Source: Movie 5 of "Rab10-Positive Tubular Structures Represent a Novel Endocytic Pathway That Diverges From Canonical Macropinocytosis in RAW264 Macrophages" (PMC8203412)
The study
The authors use light-switchable Rac1 (PA-Rac1) in cultured RAW264 mouse macrophages. Blue light turns Rac1 on and induces surface ruffles and unclosed macropinocytic cups ("premacropinosomes"); turning the light off deactivates it. They film fluorescently tagged Rab10, a small GTPase of membrane trafficking, during this process.

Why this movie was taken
It is a high-magnification view of live cells co-expressing mCherry-Rab10 (red, location of Rab10), EGFP-tubulin (green, microtubules) and PA-Rac1, during repeated PA-Rac1 ON-OFF cycles. No inhibitor is mentioned for this movie. It is a single merged two-colour panel. The first and last frames show different fields, so the file probably joins two or more clips; where it switches is not stated. Playback is ×80 real speed; no clock is printed and the frame interval is not given. Scale bar 2 µm.

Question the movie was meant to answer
How do Rab10-labelled structures change in shape and position over time, and what relation, if any, do they have to microtubules?

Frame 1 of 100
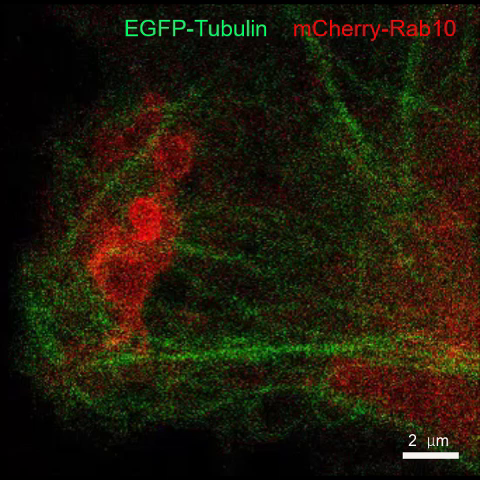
A RAW264 macrophage drinks its surroundings by macropinocytosis: Rac1 drives branched actin assembly that lifts the membrane into ruffles and cups, and Rac1 normally has to be switched off again for a cup to close and mature. Holding PA-Rac1 on with blue light stalls cups as unclosed premacropinosomes. Rab10, when GTP-bound, sits on membranes and recruits effectors that shape and transport them; in other cells it marks tubular endosomes and exocytic carriers. Microtubules usually radiate from near the nucleus and give motors tracks along which to pull membrane into tubules. The experiment asks whether Rab10 membranes reshape along such tracks as Rac1 is cycled.

Here Rab10 is already concentrated near the cell margin, on a chain of joined compartments several micrometres long. One is compact and intense, about 1 µm across; beside it a broader one has a brighter rim around a dimmer centre, as expected of a cup or vacuole membrane, and narrows into a neck. That neck ends close to a microtubule bundle running from the cell interior to the periphery, though one frame cannot separate attachment from overlap. The weaker, diffuse Rab10 deeper in the cell is probably cytosolic protein plus unresolved membranes. Whether Rac1 is on or off now is not indicated.

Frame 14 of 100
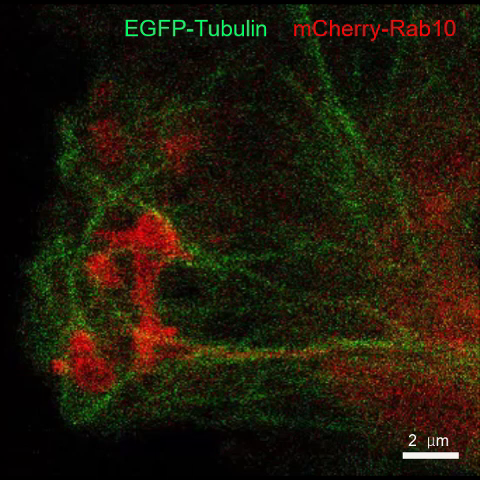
The Rab10 membrane now reshapes along microtubules: the neck identified earlier sends a tubule inward along the bundle it touched. The base first spreads into a foot on the bundle, then draws into a tapered spike, and by now is a thin Rab10 thread about 6 µm long. This stepwise advance along a bundle that was already there favours real attachment over chance overlap. If minus ends lie near the nucleus, dynein is a likely puller, though Rab10 loading onto an existing unlabelled tubule could look similar.

Meanwhile the broad cup-like compartment loses its dim centre and thins to a narrow column, as if its membrane is being drawn out or its fluid lost. The compact body above flattens beneath a curved microtubule and sharpens to a point along it, a second site of probable tension. Another Rab10 compartment brightens near the margin while those farther along the edge fade, so Rab10 redistributes unevenly among neighbouring compartments.

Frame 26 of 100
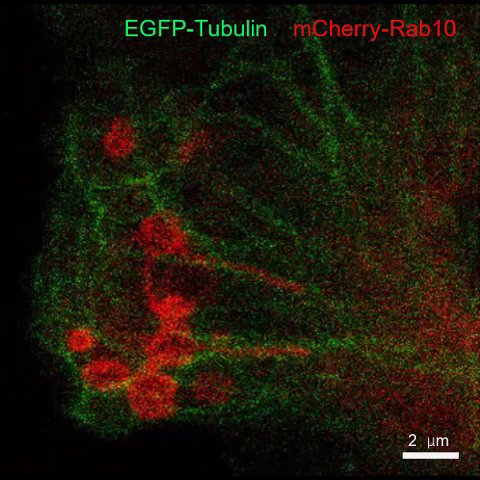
The second site of tension now gives rise to a tubule of its own: from the taper beneath the upper Rab10 body a straight thread grows inward for about 4 µm along a microtubule while the body rounds up and dims. Two tubules from separate sites, each lying along microtubules, strengthen the case for track-guided pulling. The first tubule is not a one-way extension; it reached about 9 µm inward, then shortened to about 4 µm, as would happen if motors let go and membrane tension drew it back, or if its tip lost Rab10 or broke off.

The column between the compartments thins to a thread along the flank of a dark space that excludes tubulin and has lain beside it since the start, as a vacuole would. Rab10 now begins to outline this vacuole, with a bright bulb at its base. Recruitment onto its membrane or flow from the column could both do this. Below, a rounded compartment steadily gains Rab10, and a smaller one inward of it starts to. Another near the margin rounds up and then disappears, through Rab10 release, fusion or leaving focus. Recruitment is therefore timed compartment by compartment; the Rac1 state remains unknown.

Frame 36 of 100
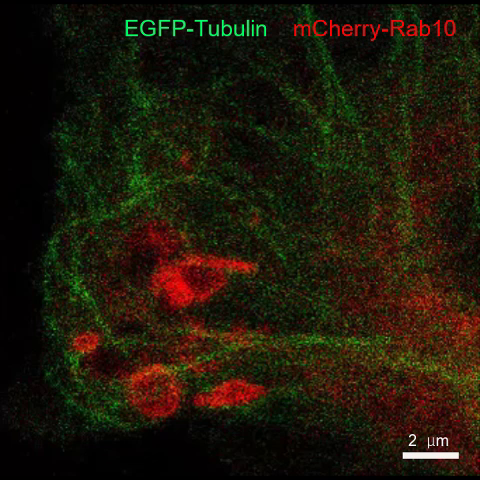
Rab10 membrane now gathers around the vacuole below the dimming upper body. Its patchy edge becomes a continuous Rab10 rim around a smaller lumen, and the bulb and the bowed thread fold into its wall. The upper tubule runs straight out of this rim, then shortens by nearly 2 µm and thickens, as expected if membrane tension beats motor pull.

The link to the lower compartments narrows and parts, by scission or by Rab10 loss from a thin bridge. Where the main microtubule bundle separates into two strands, Rab10 briefly lies along both; this signal and the first tubule then fade to scattered patches while the microtubules persist, so track loss does not explain the disappearance.

Near the margin, one compartment loses Rab10 but leaves a dark, vacuole-like space, favouring Rab10 release over departure. The more inward of the two lower compartments brightens and stretches into a spindle, probably under tension, while its round neighbour, which gained Rab10 earlier, stays Rab10-positive.

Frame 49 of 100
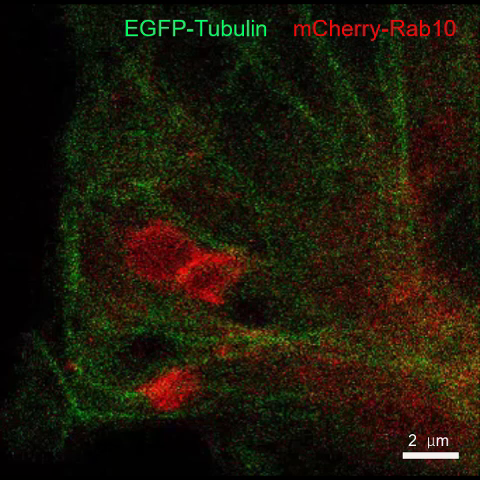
The inward tubule collapses while Rab10 appears on a second, larger vacuole beside it. The tubule first thins and reaches about 1 µm farther, then fades and shortens to a corner, leaving an angular, Rab10-rimmed vacuole still under uneven tension. Motors probably lost their hold, though Rab10 leaving the thread could contribute. The second vacuole occupies a space, next to the faded upper body, that already excluded tubulin and held little Rab10. It gains a faint rim around a dark centre, then brightens across its whole profile, about 2.5 µm wide. Rab10 therefore seems to load onto a vacuole that was already there, although the old body may merge into its wall and a shift in focus could help fill the centre. The two vacuoles press together along a bright shared border but stay distinct, with no sign of fusion.

Below, the spindle thins to a streak and vanishes. Its round neighbour persists but shrinks; it briefly shows an inward strand reaching the bundle and draws out a point toward the margin, meeting a microtubule, so it may be pulled in both directions. The small marginal compartment nearly disappears, while the adjacent vacuole-like space stays Rab10-poor. The main microtubule bundle persists throughout, again arguing that tubules can collapse without wholesale track loss.

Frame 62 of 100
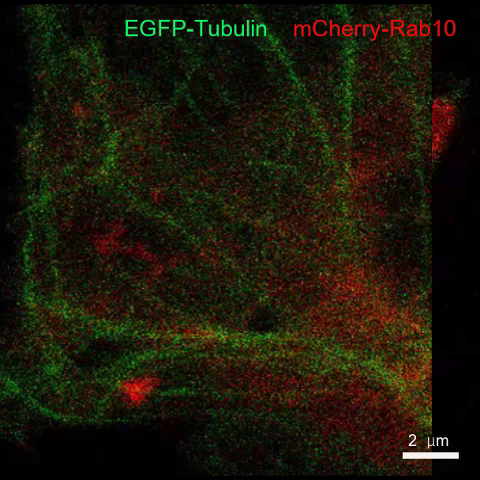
The paired upper compartments collapse while their Rab10 disappears. The upper one first turns angular, shrinking from both sides, and the adjacent vacuole loses its dim lumen, becoming a solid patch and then a broken column reaching toward the main microtubule bundle. Short Rab10 streaks appear along that bundle as this happens, so some membrane may leave along it, though no continuous transfer is visible. Only faint fragments remain, with no clear empty vacuole, which suggests loss of fluid and membrane along with Rab10 release; drift out of focus is also possible. Bleaching alone is unlikely, because the lower compartment stays bright.

That compartment shrinks, is briefly drawn into an inward-pointing spindle, then becomes compact and triangular, so its earlier outward point was transient. The bundle again outlasts the Rab10 membranes. The whole-cell shift and the Rab10 body beyond the cut edge probably come from a transition to another clip, not from migration or newly recruited Rab10.

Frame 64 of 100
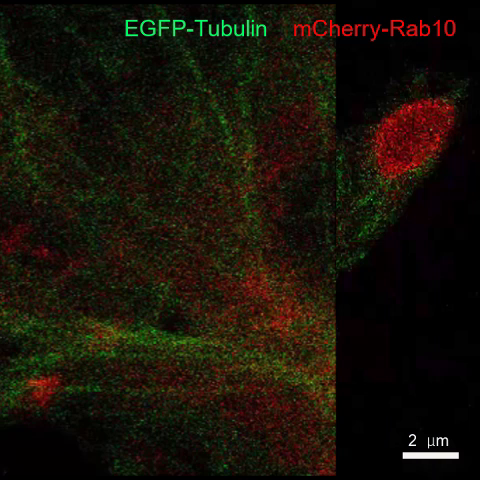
A second cell comes into view as its clip is uncovered, so its Rab10 body was not newly formed or transported in. In this cell Rab10 is concentrated on one broad oval compartment about 3 by 2 µm, close to the margin. Its signal fills the whole profile, but the edge is roughly a third brighter than the centre, as expected if Rab10 sits on the membrane of a hollow cup or vacuole; signal above and below the focal plane, or a section grazing the membrane, would fill in the centre. It has a smooth outline and no visible tubule, so no strong local pulling is evident. Tubulin lies alongside and extends from beneath it toward the cell interior, potentially offering tracks, but contact cannot be judged yet.

Both cells are still images during this changeover, so the first cell's unchanged triangular Rab10 compartment, collapsed fragments and main microtubule bundle say nothing about stability. The Rac1 state of the second cell is not indicated.

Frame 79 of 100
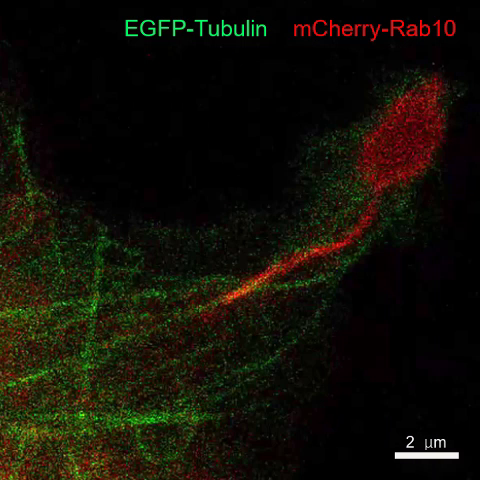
In the second cell, Rab10 membrane now extends inward along microtubules, answering the contact question left open. Microtubules already run through the narrow neck of this protrusion when its oval compartment is still smooth; a short Rab10 stub then forms at the inner end, becomes a thin thread, and lengthens and brightens into a tubule about 6 µm long. Its leading end overlaps a microtubule that continues deeper into the cell, so dynein pulling again seems likely.

The oval body meanwhile dims, tapers toward the tubule and also stretches outward into a point at the cell margin, so it is probably under tension at both ends. Brightening of the tubule argues against bleaching alone and fits membrane flowing into it, although fresh Rab10 recruitment could contribute.

Farther inside, a microtubule or thin bundle elongates by over 4 µm toward the margin, across the others. If this is plus-end growth, the tracks are themselves dynamic. The Rac1 state remains unknown.

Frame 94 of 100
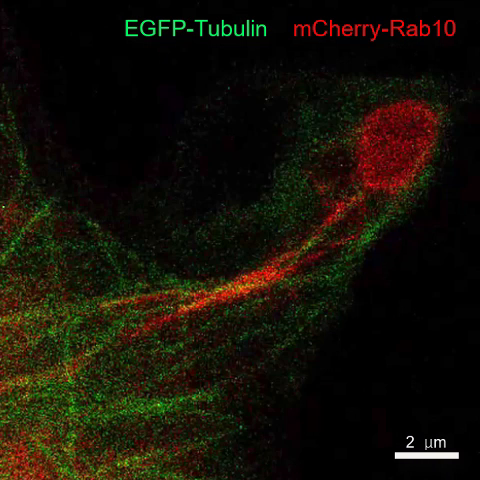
The second cell's Rab10 tubule becomes a branched network laid out along microtubules. A second Rab10 strand links the oval body to the tubule beside the original neck, overlapping tubulin as it brightens, while the original strand fades and nearly loses its visible link to the body. A new tubule pulled along another track, or the first splitting lengthwise, could explain this; Rab10 loading onto membrane already there is also possible.

The inner end stays almost still at first, then advances rapidly along a microtubule path by at least 7 µm and leaves the imaged field, so the network reaches at least 13 µm from the body. Its far part then dims as a fork appears, the new arm following a different microtubule, as if separate motor groups pull on the same membrane.

The body loses its outward point and rounds up, so tension on that side relaxes while inward pulling probably continues. Beside it, a Rab10-poor vacuole-like space gains a faint, incomplete Rab10 rim. The Rac1 state remains unknown.

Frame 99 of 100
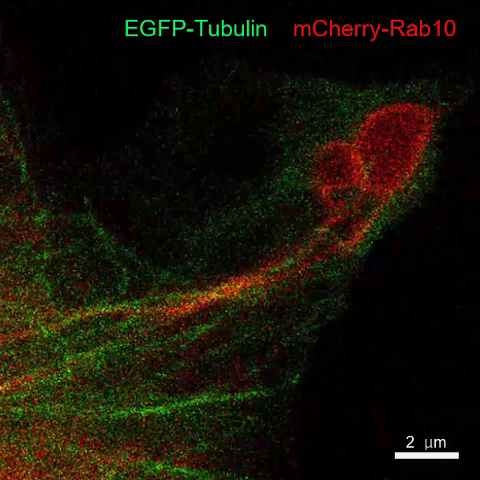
Rab10 spreads onto the vacuoles beside the second cell's oval body while the forked network is redrawn along its tracks. The faint partial rim seen earlier closes into a continuous Rab10 ring about 1.5 µm across, and a smaller ring appears beneath it, near the base of the newer strand. Rab10 recruitment is likely, though membrane flowing back from the tubule or a focus change could contribute.

The oval body's centre dims a little within its brighter rim, which favours a hollow cup or vacuole over densely packed membrane. Its base tapers along the tubulin at the cell margin and rejoins the original strand, so that strand's earlier fading was probably not permanent scission.

Farther inside, the newer fork arm extends at least another 3 µm along its microtubule and leaves the field, then dims modestly. The older arm loses a stretch of Rab10 near the fork while its far part stays bright; it may have been cut there, or a thin bridge may have lost Rab10 or left focus. Neither arm visibly retracts, because both still reach the edge of the imaged field. A separate microtubule or thin bundle extends nearly 2 µm toward the margin, probably by plus-end growth. The Rac1 state remains unknown.

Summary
In RAW264 macrophages, Rac1-driven actin builds macropinocytic cups, and Rab10 marks the membrane reshaped here. In the first cell (frames 1–62), Rab10 begins on joined compartments near the margin. One tubule advances inward along an existing microtubule bundle by frame 14, and another follows a separate track by frame 26. Both shorten, then the first fades by frame 36 and the second collapses into its vacuole by frame 49. Meanwhile Rab10 loads onto two vacuole-like spaces that were already visible (frames 24–34 and 41–49). These paired compartments lose their form and most of their Rab10 by frame 62, while the bundle persists.

In the second cell (frames 64–99), a smooth oval compartment sends a tubule about 6 µm long down a microtubule-containing neck by frame 79. By frame 94 it is a forked network reaching at least 13 µm and leaving the field. By frame 99 the newer arm also leaves the field, the older arm has lost its visible link near the fork, and Rab10 rings outline vacuoles beside the body. Inward pulling, probably by dynein, against membrane tension would explain the extensions and collapses, but neither was measured. The frame interval is not stated. If playback matches the clocked companion Movie 4, each frame is roughly 8 s, so the first cell covers about 8 minutes.

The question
The movie answers partly. It clearly shows Rab10 structures changing from rounded compartments to tubules and back, or fading. New tubules lie along microtubules already present: frames 14 and 26 show this in the first cell, and frames 64–79 show the neck microtubules preceding the tubule in the second. Fork arms on different tracks (frames 94–96) strengthen the link. Frames 36, 49 and 62 show that Rab10 structures can disappear while the main bundle remains, so tracks alone do not sustain them.

This movie alone cannot show that microtubules are required or which motor acts. Companion movies help with the first point: Rab10 tubules run long and straight toward the nucleus in an untreated cell (Movie 2), but in a nocodazole-treated cell (Movie 6) Rab10 compartments still form and carry only short, crooked projections. That is one cell each. Movie 4 shows microtubules radiating from a hub beside the nucleus, so inward growth fits a minus-end motor; yet Rab10's known partners KIF13A and KIF13B are kinesins linked to recycling-endosome tubules (PMC9081326), and kinesins generally move toward plus ends. Single-plane overlap is not proof of attachment, and the unmarked Rac1 state prevents linking tubulation to ON or OFF.

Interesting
1. Rab10 arrives on vacuole-like spaces that already excluded tubulin: two in the first cell (frames 24–34 and 41–49) and, less clearly seen beforehand, those beside the oval body in the second (frames 94–99). Recruitment to an existing membrane is the simplest reading, with moderate confidence, but flow from a joined compartment or a focus change could mimic it. Z-stacks with a separate membrane marker would test recruitment, photoactivatable Rab10 switched on in a tubule would test flow, and extracellular dextran would show whether the vacuoles are open or closed.

2. Rab10 loss takes two forms. One marginal compartment loses Rab10 by frame 34 and leaves a dark space still visible near frame 61, whereas the paired compartments shrink and become irregular as they fade (frames 51–61). The first suggests Rab10 release, the second collapse of the compartment, perhaps by reopening at the surface. The difference is clear, its cause is not. A membrane marker with a fluid-phase dye would show whether contents escape.

3. Separate microtubules or thin bundles extend toward the margin in the second cell (over 4 µm by frame 79, nearly 2 µm by frame 99). Growth could supply new tracks. Extension is fairly certain, but sliding or refocusing remains possible. EB3 comets would identify plus-end growth, and low-dose nocodazole would test whether tubules need dynamic tracks.

